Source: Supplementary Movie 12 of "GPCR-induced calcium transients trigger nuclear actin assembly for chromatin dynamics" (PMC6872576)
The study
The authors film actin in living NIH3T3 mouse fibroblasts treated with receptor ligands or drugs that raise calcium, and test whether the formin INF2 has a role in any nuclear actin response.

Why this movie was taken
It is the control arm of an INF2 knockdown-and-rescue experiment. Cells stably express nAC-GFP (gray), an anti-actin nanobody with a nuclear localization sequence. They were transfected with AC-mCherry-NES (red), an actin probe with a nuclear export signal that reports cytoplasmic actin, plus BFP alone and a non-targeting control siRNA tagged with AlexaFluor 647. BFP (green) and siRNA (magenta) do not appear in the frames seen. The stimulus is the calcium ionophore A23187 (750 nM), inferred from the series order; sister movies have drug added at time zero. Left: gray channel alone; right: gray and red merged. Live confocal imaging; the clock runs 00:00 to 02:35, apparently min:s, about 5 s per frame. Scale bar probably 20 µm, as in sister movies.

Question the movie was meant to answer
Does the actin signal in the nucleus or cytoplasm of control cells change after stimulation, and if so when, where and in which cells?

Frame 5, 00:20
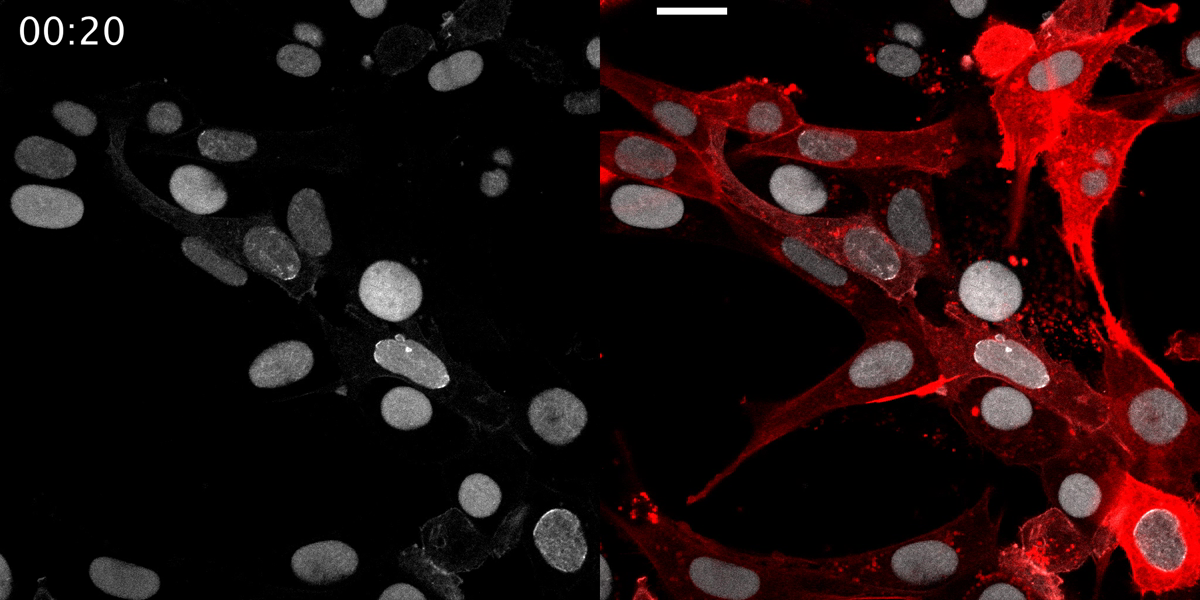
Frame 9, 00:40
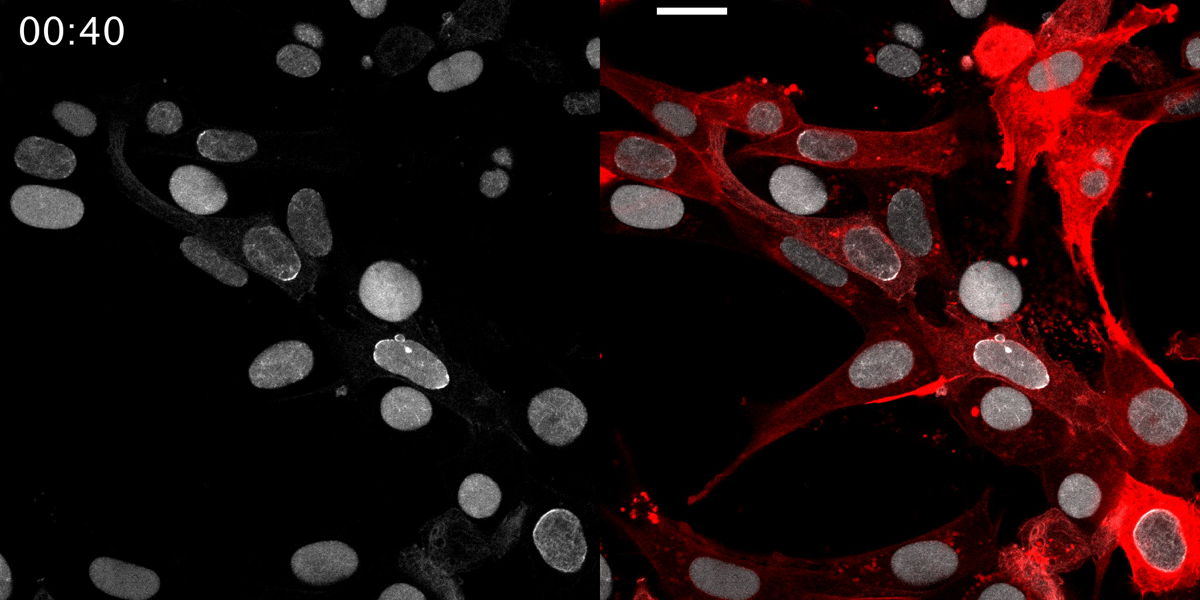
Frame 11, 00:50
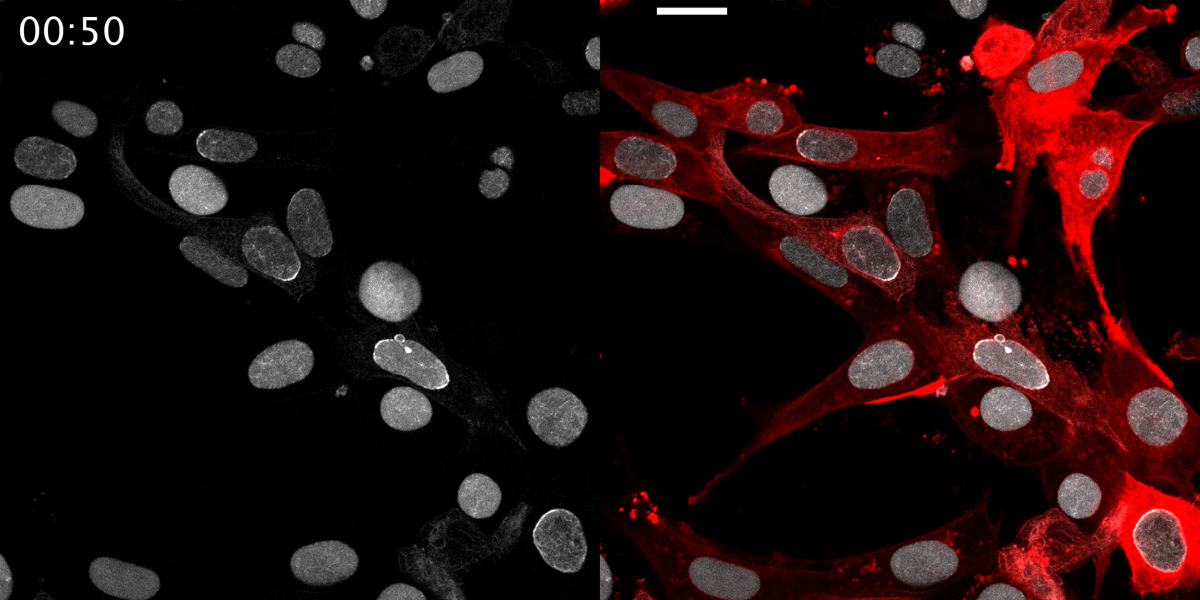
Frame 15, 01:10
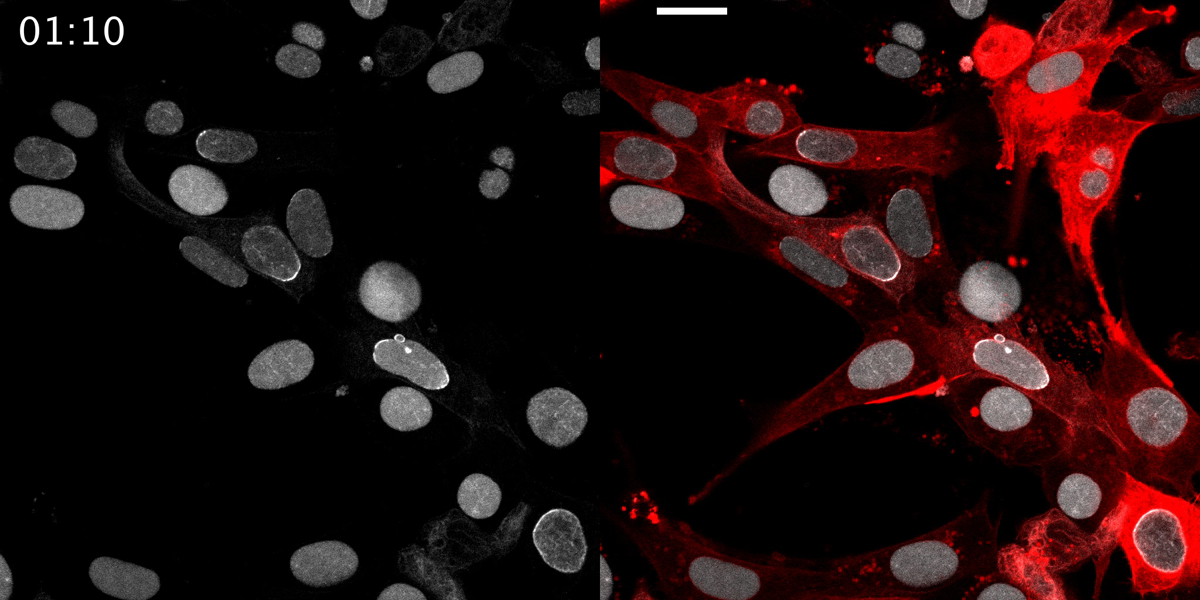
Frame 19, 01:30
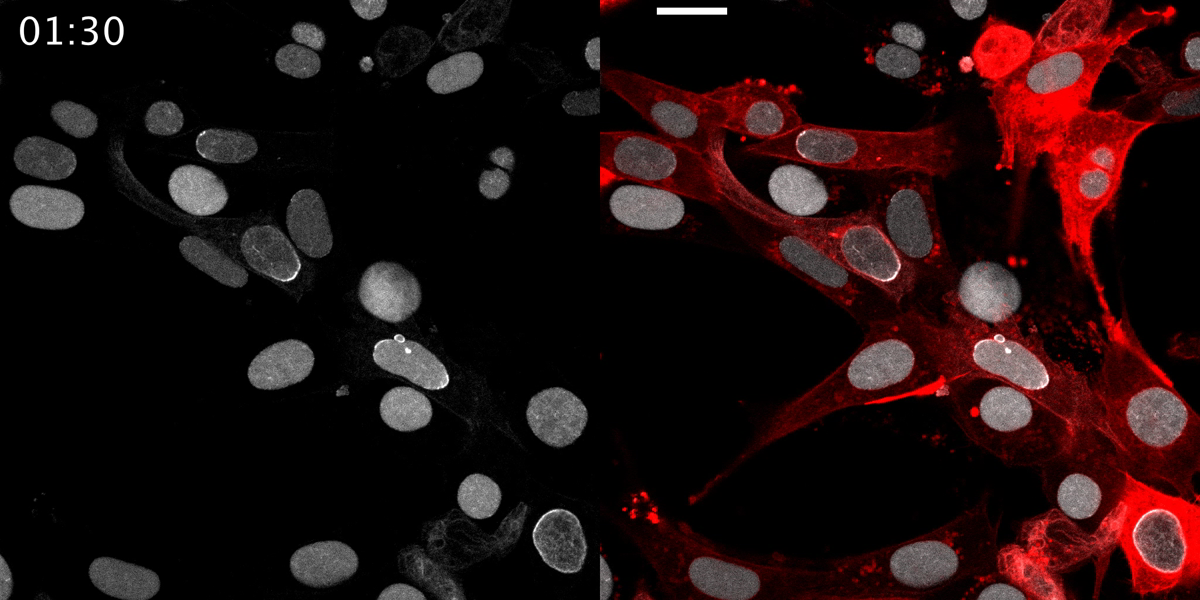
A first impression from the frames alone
Envelope actin starts and persists at nuclear ends, as if certain poles hold nucleating sites. In the frames, the fibroblast with cortical nAC-GFP lights up at one end at 00:15-00:20 and that end keeps the last compact patch at 02:35. The elongated nucleus starts at its ends and keeps its last traces at one tip, and the long upper cell's rim begins at one end. A well-mixed calcium rise would not by itself predict such polarity. Inference: nuclear tips may differ in curvature, tension, lamin or pore density, nearby ER, or local calcium release. The pole that starts first seeming also to end last suggests a fixed spatial cue rather than chance filament loss.

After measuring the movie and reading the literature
Calcium-triggered nuclear actin favours the nucleus's ends
When calcium rises in mouse fibroblasts, the elongated nuclei that build a strong actin coat inside their envelope usually have its brightest part near an end of the oval (13 of 16 nuclei), although that end does not reliably fade last.

Some fibroblast nuclei build actin along the inside of their envelope about 15-20 seconds into this movie. The first reader saw this coat begin and persist at nuclear ends. Three checks the idea needs could not be run: stimulating a cell twice, z-stacks against tilt, and maps of INF2, emerin, lamin or calcium on the same rim. A fourth, whether ends truly last longest, came out against it.

The end caps are real in the three named nuclei. One lights at a single end and keeps a patch there to frame 32; another lights at one end and loses the cap by about frame 26; the elongated nucleus lights at both ends, and an attached bleb outlasts its tip.

I measured rim gain around all segmentable nuclei in six movies. Of 71 elongated nuclei outside the knockdown movie, 16 responded strongly. In 13 of these the brightest site lay beyond 0.8 of the half-length; the mean was 0.87 against 0.58 for random rim sites (p<0.0001), and the 11 outside this movie agree (p=0.0004). Thrombin alone is suggestive (n=5, p=0.08), and singly only 4 of 24 nuclei at the looser cut are significant. Weak responders show no end bias. In the one INF2-knockdown movie, 0 of 32 nuclei exceeded a gain of 0.12.

Timing divides the claim. Scaled to its own peak, the brighter end reached half-rise before the flank in 10 of 16, tied in 4 and lagged in 2. Its half-decay came later than the flank in only 7, tied in 3 and came earlier in 6. So the ends are usually brighter and often earlier, not reliably last. Early and late maxima share an end in 14 of 16, but unmoved filaments could explain that.

The cause is untested. Outline curvature correlates weakly (positive in 20 of 24), yet one end dominates in 11 of 16, which curvature alone does not explain. Edge steepness does not significantly predict gain. The cytoplasmic probe was higher beside the brighter end in only 6 of 16, but leaked signal outside the envelope is not resolved away.

The source paper reports filaments from the inner membrane and counts positive cells (Fig. 3e, Supp. Fig. 2A); Fig. 1a shows an uncommented bright tip. Figs 2, 4 and 5 were not opened. The nearest paper, PMC7195445, already places nuclear actin at one nuclear tip in polarised cells, and at both after emerin loss. What remains new is the rapid calcium-triggered form: a new case of a known kind.

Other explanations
1. Tilt or steeper walls at the ends. For: single plane. Against: edge sharpness before stimulation is similar at ends and flanks in most nuclei (fibroblast 0.26/0.22/0.23) and does not significantly follow rim gain (rho 0.12, p=0.24, positive in 16/24). It is raised at the end of one rescue nucleus (0.48 vs 0.24). About 10%; not excluded without z-stacks.
2. Noise or segmentation. Against: weak responders (n=47) peak at 0.57 vs 0.59 random; siINF2 (n=26) 0.64 vs 0.58, slightly toward the ends. About 5%.
3. Cytoplasmic perinuclear actin seen by leaked nAC-GFP. For: the fibroblast's cytoplasm carries nAC-GFP; the red probe also rises around nuclei; pixels of about 0.3 um cannot separate the two membranes. Against: in one Movie 1 nucleus green lies inside red and the strongest sides differ; red around the brighter end was higher at baseline in 6/16 and rose more in 6/16. About 12%.
4. Local calcium or ER at one end. Not testable: no calcium or ER channel. About 15%; can coexist.
5. Emerin-like front-rear envelope polarity. Published in other cells (PMC7195445), untested here. About 30%; a form of the main explanation.

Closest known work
Nearest: PMC7195445 (opened by passages). With a nuclear actin chromobody, nuclear actin lies more often at the front tip of nuclei in polarised cells, and at both tips after emerin knockdown. Same: nuclear actin at one or both tips. Differs: distribution maps in front-rear polarised RPE1 cells, no calcium trigger or INF2 test in the passages read. There SUN2 is central, which counts against SUN2 as the end cue. Left as new: end-weighted rim actin within seconds of a calcium stimulus, missing in one INF2-knockdown movie.
PMC11549082 (opened by passages): the same calcium response needs SUN2 with INF2; INF2 at the membrane rises within 60 s; no polar pattern in the passages returned.
PMC12868199 (opened by passages): INF2/calcium rim on the cytosolic side.
Abstracts only: PMC5140269, calcium-mediated actin reset; PMC8928808, curvature dilutes the lamina; PMC509406, emerin caps actin pointed ends.

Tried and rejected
'Ends last': half-decay later than the flank in 7/16, tied 3, earlier 6; rejected as a rule. 'All nuclei': only 16 of 71 elongated nuclei outside the knockdown movie respond at >=0.3; the 47 weak ones show no end bias. 'Both ends': the weaker end beats the flank in 7/16. Early-late match fails in some: 3 of 16 strong responders have maxima more than 3 bins apart, and two profile correlations are near or below zero. Single-cell significance: 4 of 24. Thrombin alone p=0.08. Edge steepness p=0.24. Cytoplasmic red probe predicts the brighter end in 6/16. First masks merged touching nuclei.

